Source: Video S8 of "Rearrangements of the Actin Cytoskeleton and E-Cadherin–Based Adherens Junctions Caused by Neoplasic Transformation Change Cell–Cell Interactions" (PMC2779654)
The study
The authors compare a nontransformed rat liver epithelial cell line (IAR-2) with transformed lines derived from it, looking at the actin cytoskeleton, E-cadherin-based cell-cell junctions and how cells behave when they touch.

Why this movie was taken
It is the nontransformed example in the live imaging of junctions while cells meet. IAR-2 cells stably express GFP-E-cadherin, a fluorescently tagged cell-cell adhesion protein, shown in greyscale (brighter means more GFP signal). A monolayer on a coverslip was scraped with a needle to make a narrow wound (about 100 µm); cells were generally left 3-4 h, until the wound started to close, before filming. No drug treatment. Single fluorescence panel, live cells, 100x objective; the exact microscope used for this movie is not stated. Images every 30 s for 13 min; the printed clock runs from 0 to 13 min. No scale bar is visible. The paper does not identify the bright patches inside the cells.

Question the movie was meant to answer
What happens to the GFP-E-cadherin signal where two cells come into contact, and how is it arranged over time?

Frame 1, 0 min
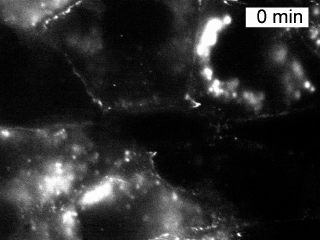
These are rat liver epithelial cells closing a wound, and the movie asks how E-cadherin is deployed when cells from facing edges meet. E-cadherin spans the plasma membrane. Its outer domains bind E-cadherin on a neighbour in a calcium-dependent way, and its tail connects through catenins to actin. In nontransformed epithelia, lamellipodia typically make the first contact, then cadherin clusters gather there and the local actin is remodelled into a stable junction. Only cadherin is labelled here, so any actin or protrusive activity has to be inferred.

At time zero the fronts are already close, and may be touching, at one place. Just below the upper cell with the brightest internal patches, the dark strip narrows to a faintly grey bridge that holds scattered E-cadherin puncta in two loose rows, one under the upper cell's margin and one a little lower. On either side the strip opens into dark spaces, which may hide weakly expressing cells or thin lamellae. Behind the upper front, cells hold mature-looking contacts: GFP-E-cadherin forms narrow, partly beaded lines between neighbours. Two of these lines end in brighter accumulations at the wound margin, where a junction meets the free edge and probably bears tension. Along the free margins the signal is faint, as expected for cadherin without a partner.

The intense patches around dark, probably nuclear, areas are intracellular, perhaps Golgi or endosomal cadherin, but they are unidentified and expression clearly varies between cells.

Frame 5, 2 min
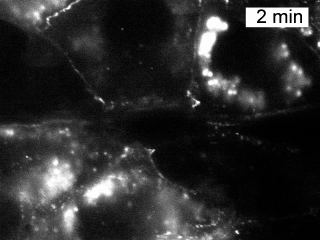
The cells are starting to organise E-cadherin at the bridge between the two fronts, just below the bright-vesicled upper cell. Puncta scattered there at time zero have partly lined up into a short, beaded streak roughly parallel to that cell's margin, and the second row has become an easier-to-follow oblique line of puncta. The two rows also draw slightly together, closing roughly a quarter of the space between them where they are nearest. This looks like early contact, probably with cadherin clusters forming where thin lamellae touch or overlap and being aligned by the underlying actin. Puncta on a single cell's membrane, or a small focus change, could look similar, although focus would not easily bring two rows closer.

The older junctions and their bright ends at the wound margin persist with small shape changes, as expected of stable adhesions. By contrast, the intracellular bodies rearrange between successive images, which suggests mobile vesicles, but no delivery to the contact is visible.

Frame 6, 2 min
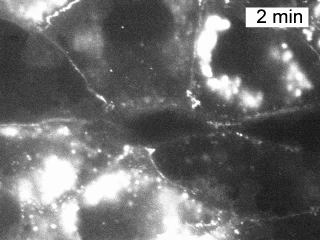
The cells hold the new contact with little real change over this short interval. The whole field brightens at once, background included, which points to an exposure or display shift rather than new E-cadherin. It does reveal that much of the dark area below the contact is a weakly expressing cell, not open wound.

That cell's faint margin rises from the bright junction end on the lower front and runs into the oblique row of puncta, not into the beaded streak above it. The streak instead follows the upper cell's side. The two rows therefore seem to border a narrow zone where the cells meet, at least as bright as either cell beside it, with a dark lens on one side and a dark wedge on the other, probably remaining gaps. This would fit overlapping lamellae with E-cadherin clustered along each edge of the overlap, and favours adhesion over clusters on a single cell, although the label cannot prove overlap. If so, the contact would grow by closing outward into these gaps. The older junctions keep their positions.

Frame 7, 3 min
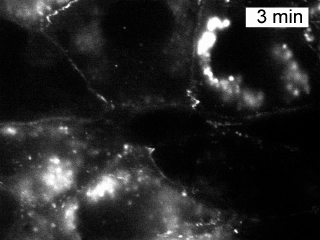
The cells keep the young contact and may be edging it outward. The beaded streak and the oblique row of E-cadherin puncta stay in place, but the streak's far end shows a faint extension that was not evident in a slightly brighter image a minute earlier. The whole field dims together, reversing the earlier brightening, so this is neither cadherin loss nor a brightening effect, though a small focus change could contribute. The weakly expressing cell's body fades almost into the background while its puncta stay visible, which shows that E-cadherin is locally concentrated there. Persistence over about a minute fits clusters held by binding to the neighbour and probably anchored to actin, although this label cannot show the anchoring. The dark lens and wedge remain open.

The older junctions and their bright ends also persist. Inside the cells, the formerly saturated masses now resolve into packed granules, so their apparent shrinkage is mostly the dimming. Small spots around them have shifted, consistent with mobile, possibly endosomal, carriers, while the junctional clusters keep their positions. No carrier can be followed to the new contact.

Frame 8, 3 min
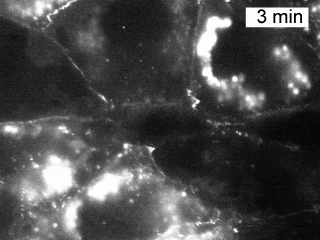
The cells keep the young contact in place, with no clear growth over this interval. The whole field brightens again, so the fuller beaded streak, the clearer far end of the oblique row and the swollen-looking intracellular masses can't be read as added E-cadherin. What does hold through these swings is position: the clusters stay between the same two edges, as expected if binding across the contact restrains them.

The brighter image also shows that the dim cell has a faint, partly beaded line on its lower side, probably a border with another neighbour. On the left, the space above the lower cell's smooth margin is as grey as a cell body, so cells probably already cover it; only the lens and wedge remain distinctly dark, and neither has visibly closed. In line with that smooth margin, below the bright end of the left-hand upper junction, a small E-cadherin punctum stands out. It may mark a second place where the fronts are meeting.

Small spots within the lower cells and the upper cell have changed position while the older junctions have not, again separating mobile, probably vesicular cadherin from anchored cadherin.

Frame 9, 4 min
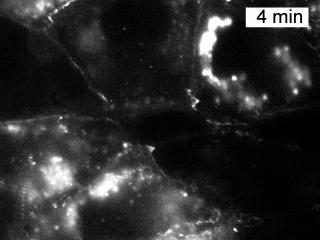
The cells keep the young contact, and the beaded streak holds up better than the oblique row beside it. The whole field dims again, yet E-cadherin in the streak stays clear along its full length, while the brightest puncta of the oblique row lose much of their lead over the others. Those puncta have not scattered: they lie slightly closer to the streak than before. They may therefore be getting drawn toward it as the two edges come together, though partial dispersal, internalisation or a small focus change could explain their fading. The lens and wedge have not visibly closed.

Below the left-hand upper junction, the single E-cadherin punctum is now a short row in line with the lower cell's margin, which strengthens the case for a second contact. Farther back on that smooth margin, a compact bright spot now sits just above a group of intracellular spots, with a faint tail toward them. It may be a cadherin carrier reaching or leaving the membrane, or a new surface cluster; one image cannot give its direction, and it lies well away from both contact sites. Other spots in this cell shift slightly, while the older junctions and their bright ends stay in place.

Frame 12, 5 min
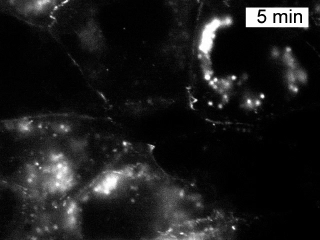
The cells appear to be consolidating E-cadherin at the young contact by bringing its two rows together. The beaded streak has become a thinner, more continuous line, curving at its near end toward the bright junction end of the upper cell but not joining it. Just below it, the nearer puncta of the oblique row have swung round until they run almost parallel, and the space between the rows shrinks by roughly a quarter; the rest of the oblique row has faded, which dimming alone might explain. The change builds over successive images although the field dims. It probably reflects the lower cell's edge moving up to the upper cell's, with clusters carried along and perhaps pulled into line by actin, though a focus shift could contribute.

In the left lower cell, the spot on the smooth margin leaves within about 30 s, and a spot, then an elongated streak, appear just inside and farther along the cell. That favours a mobile, perhaps endocytic carrier over an anchored surface cluster, if these are the same object. In the upper cell, discrete bodies separate from the perinuclear mass toward the margin, but none visibly reaches the contact. The older junctions stay put.

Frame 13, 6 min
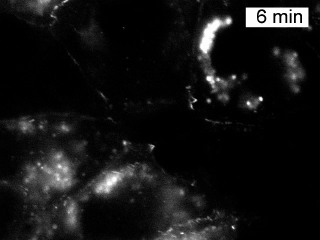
The cells hold the young contact, with E-cadherin now most secure in the part nearest the upper cell's bright junction end. There the streak stays a thin, nearly continuous line although the whole field dims, while its far half and the parallel puncta below fade. Dimming alone could explain that fading, so I can't call it disassembly, and the contact has not visibly lengthened or joined the older junction.

Where the left-hand upper junction points at the lower cell's smooth margin, a short E-cadherin streak looks slightly longer despite the dimming. It may be a second small contact between the fronts, or a reoriented cluster.

In the upper cell, the bodies that had separated toward the margin are fewer and one seems to lie farther back, so they probably wander rather than feed the contact. The elongated streak inside the left lower cell stays put, which weakens my idea that it was a moving carrier.

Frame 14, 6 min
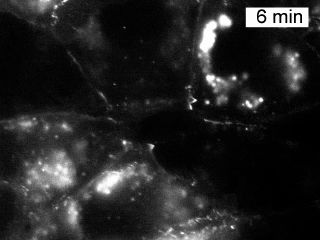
The cells still hold the young contact and have extended it a little. As the whole field brightens, E-cadherin reappears along the far half of the beaded streak and in nearby puncta, so the fading I noted last time was mostly dimming, not disassembly. Compared with the 5 min image, when the field was about as bright, the line now reaches roughly a fifth farther, mainly away from the upper cell's bright junction end. The puncta beneath its far half lie closer to it, as if the two edges are still drawing together and feeding their clusters into one line. The streak still stops short of the bright junction end, and the dark lens and wedge remain open.

The left lower cell's smooth margin can now be followed into the short streak facing the left-hand upper junction. That places this E-cadherin on the cell's edge and makes a second small contact plausible, although a gap still separates it from the junction tip.

In the upper cell, a large body now stands apart from the perinuclear arc. Brightening should blur them together, so this probably reflects real movement or remodelling of an intracellular compartment. The elongated streak inside the left lower cell gives way to a rounder spot, perhaps a carrier changing shape or a different one.

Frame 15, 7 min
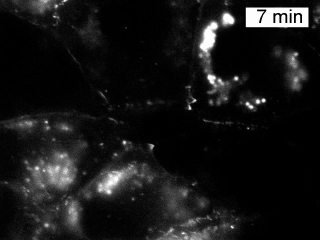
The cells are extending the young contact outward, away from the upper cell's bright junction end. The field dims again, which should shorten a faint line, yet the thin, beaded E-cadherin line runs somewhat farther toward the wedge than in the brighter image before it. Beneath its far half, one row of puncta now lies almost against it, so the added length probably comes partly from clusters on the lower cell's edge closing up to the line, with new binding holding them there. A small focus change could contribute. The line still stops short of the bright junction end above it. At the possible second contact, the short streak facing the left-hand junction stays clear, with a faint punctum beyond its tip, too slight to call growth.

The intracellular pools behave differently. In the left lower cell, a second spot now lies between an existing one and the smooth margin, and another stands out deeper inside. These are probably vesicles moving or coming into focus, and neither shows delivery to a junction. In the upper cell, the large separated body shifts slightly farther from the perinuclear arc, and the small bodies near the margin regroup, which favours real movement over dimming alone.

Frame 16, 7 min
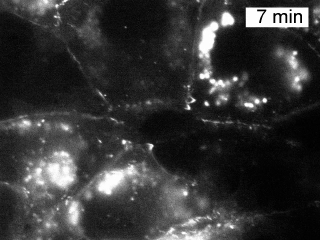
The cells keep both contacts, and the brighter field shows how the young one sits between the two edges. Its E-cadherin line stays thin and beaded, and its far end now lies about where the upper cell's faint margin peels away and the dark wedge opens. This fits cadherin concentrating only where the two edges meet, with little on the free margin beyond. The line may reach slightly farther than before, but brightening could reveal that end, and the lens remains open.

At the possible second contact, the short streak now appears joined to the punctum beyond its tip. Clusters may be merging there, though again the brightening could link them.

Intracellular cadherin is more clearly mobile. In the left lower cell, the paired spots beneath the smooth margin shift along it and change their alignment, while in the upper cell one body now stands apart near the bright junction end. That would suit a vesicle heading for the junction, but it has not visibly arrived, and earlier bodies here wandered back.

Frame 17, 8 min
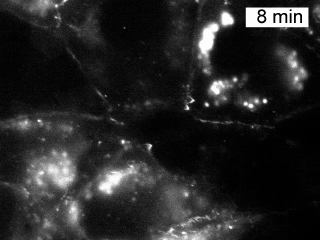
The cells continue to extend the young contact at both ends. Although the field dims, its E-cadherin line reaches nearer the upper cell's bright junction end, without joining it, and slightly farther toward the point where the two margins part. Dimming should shorten a faint line, so the gain is probably real, though small and open to a focus effect. Beneath the far half, the last puncta of the separate lower row can no longer be told apart from the line. The two rows have probably merged as the lower cell's edge closed against the upper one, zipping the contact outward, although fading of those puncta could contribute. The lens and wedge remain open.

At the possible second contact, the streak and its punctum stay joined despite the dimming, so brightening alone did not link them.

In the upper cell, a chain of bodies gathers into a compact cluster, while the elongated body nearer the contact resolves into two. The body beside the bright junction end hardly moves, so the line lengthens without any visible arrival of this candidate carrier.

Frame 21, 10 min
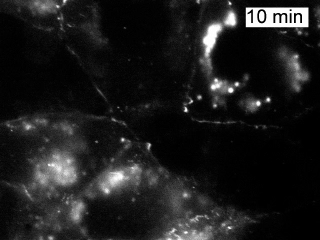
The cells are now clearly lengthening the young contact. Its E-cadherin line creeps outward at both ends over successive images, nearly reaching the upper cell's bright junction end and extending farther toward the wedge. Because the gain is progressive and occurs without overall brightening, it supports my zipping idea: each new stretch of apposed edge probably captures cadherin beside existing clusters, turning the early puncta into a thin line.

At the second contact, the left-hand upper junction and the short streak come closer together, and a faint thread of E-cadherin now runs on from the streak along the lower cell's margin toward that front's bright junction end. This strengthens the case for a real contact joining the two fronts' older junctions, though focus could help reveal so thin a line.

The body beside the upper cell's bright junction end drifts toward the older lateral junction and away from the young line, which weakens my suggestion that it supplies that contact. Other bodies keep regrouping around the nucleus, so growth may draw mainly on surface cadherin, though small vesicles could go unseen.

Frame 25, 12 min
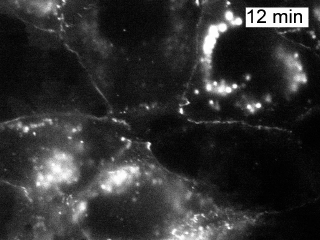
The cells are still lengthening the young contact and smoothing it. At the end toward the wedge, beaded E-cadherin first straightens into a more continuous line, then reaches farther along the apposed edges. Straightening precedes the final brightening, so it probably reflects clusters merging or being aligned, perhaps by actin; brightening may exaggerate the last gain. At the other end, the upper cell's bright junction end keeps creeping down and away from the cell centre while the line extends to meet it, leaving only a small gap, so old and new junctions are close to becoming continuous.

The left-hand upper junction now meets the lower cell's margin beside the short streak, strengthening the case for a second contact. The thread that briefly ran on from that streak toward the lower front's bright junction end breaks within a minute and does not return with the brightening, so that link was transient or left focus. The streak's own tip instead curves that way. Puncta along the free margin between the two upper junction ends stand out, but similar ones have been there throughout, so they need not be new contact.

The body beside the bright junction end moves farther from the young line, while other bodies resolve and regroup around the nucleus. Again, none visibly feeds the growing contact.

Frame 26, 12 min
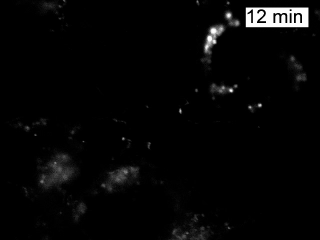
The cells have almost certainly kept their contacts, and this interval says nothing about growth. The whole field goes nearly black within the same minute, old junctions and cell bodies included, so this is an exposure or display change rather than cadherin loss.

The dimming instead ranks where E-cadherin is most concentrated. The perinuclear bodies and the bright junction ends on both fronts survive best. The short streak at the second contact persists as two faint pieces, and only traces of the young line remain, in their previous place. The older lateral junctions behind the upper front vanish almost entirely. So cadherin at the new contacts seems locally at least as dense as in those established thin borders, though focus could affect the comparison. Dense junction ends fit clusters gathered where edges converge, perhaps under tension.

In the lower cells, the formerly saturated masses resolve into granules within a diffuse haze, probably packed vesicles; their smaller outline is not evidence of release. In the upper cell, the paired bodies nearest the young line move slightly apart, without reaching it.

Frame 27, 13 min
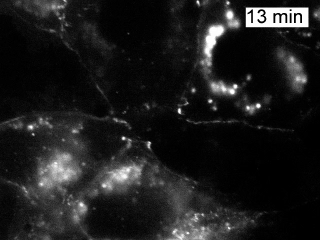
The cells have kept the young contact, now a long, thin and almost unbroken E-cadherin line where scattered puncta stood early on. The older junctions return in their former places as the field comes back, confirming that the near-black interval was not cadherin loss. The field is still dimmer than before that interval, yet the line reaches about as far toward the wedge, so its earlier reach was not just brightening. A small gap still separates it from the upper cell's bright junction end, so the two have not fused.

At the second contact, the left-hand upper junction still converges on the lower cell's margin beside the short streak, whose curved tip is now clearer. A faint thread links the lower front's two bright ends, but it does not reach the streak. The lens between the two contacts is much smaller than at the start and no longer darker than the weakly expressing cell below, so it has probably narrowed or been covered by a thin lamella.

Inside the upper cell, small bodies reappear near the margin without visibly joining the line. Across the movie, the cells probably build a tangential junction by clustering and aligning cadherin along the meeting edges, although its source and the actin behind it remain unseen.

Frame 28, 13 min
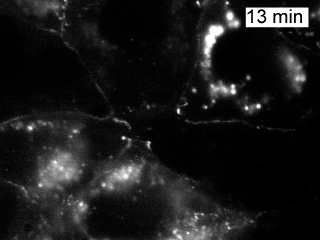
The cells hold the young contact at its full length while the second contact becomes more coherent. The field dims slightly, yet the thin E-cadherin line reaches just as far toward the wedge. It still stops short of the upper cell's bright junction end.

At the second contact, the left-hand upper junction, the lower cell's margin and the short streak now meet almost without a break. The streak itself is several times longer than the punctum it began as, and its curved tip bends toward the lower front's bright ends without visibly reaching them. The cells are probably forming a vertex where an old junction joins a new one, although a small focus change could also close so narrow a gap.

In the upper cell, the two small bodies between the perinuclear arc and the young line change position relative to each other, and the pair at the arc's end realigns. This continued local movement fits mobile vesicles or endosomes, in contrast to the junctional cadherin, which stays in line along the cell borders; neither small body reaches the line.

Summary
E-cadherin joins epithelial cells by binding its counterpart on a neighbour; in other work, catenins link it to actin, and IAR-2 cells settle into stable tangential junctions [PMC4514802]. Here, cells across a nearly closed wound turn scattered E-cadherin puncta into a tangential junction along their meeting edges. At 0 min two loose rows of puncta mark the site, so contact may already have begun. By 2-3 min the upper row is a beaded streak. From then on, growth is gradual rather than late: at matched brightness the line lengthens from about 3 to 13 min, reaching roughly three times its 3 min length. Meanwhile the lower row, on the weakly expressing cell's edge, moves up and merges with the line by about 8 min. The line nears the upper cell's bright junction end, which itself shifts toward it, but does not clearly fuse. A second contact starts as a punctum by about 3 min and is a short streak by 6 min; by 13 min the left-hand upper junction meets the lower cell's margin and streak almost without a break. Intracellular bodies rearrange throughout without visibly feeding either contact. Clustering, binding and actin-driven alignment probably build the junction, but actin is unseen.

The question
Where the cells meet, GFP-E-cadherin gathers first as puncta, then as a beaded row, and finally as a narrow, nearly continuous line parallel to the apposed edges. The line persists and lengthens at both ends, while the free margins beside it stay faint. The 0, 3, 6, 10 and 13 min frames show this sequence; 10 and 13 min are strongest because growth is visible although the field is no brighter. In the paper's transformed example, by contrast, dots become short strands set across the contact. The movie answers arrangement over time clearly for the main contact and partly for the second, smaller one. It does not show the first touch for certain, the cadherin's source or its actin links. Fluctuating brightness and possible focus changes prevent reliable estimates of amount.

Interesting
First, an older beaded junction well behind the upper front swings from oblique to nearly upright and ends at a branched vertex by 10-13 min. My notes called the older junctions fixed, which was too simple. Neighbours may be rearranging or tension changing. I am fairly sure of the movement, not its cause; laser cutting with myosin imaging could test tension.

Second, bright E-cadherin accumulations persist where older junctions meet free edges, and one shifts steadily toward the growing line from about 6 min. They may be tension-bearing anchors that seed or join new junctions. Persistence is clear, function speculative; imaging vinculin and actin, then ablating one, would test this.

Third, the far half of the line forms where two rows of puncta converge, while large intracellular bodies wander without visibly reaching it. Clusters already at the cell surface may therefore supply part of the growth, perhaps as overlapping lamellae draw back to one boundary. The convergence is clear; the overlap and the source are guesses, because small vesicles could be missed. A membrane marker of a different colour in each front, with photoconversion of surface or intracellular cadherin, would distinguish them.

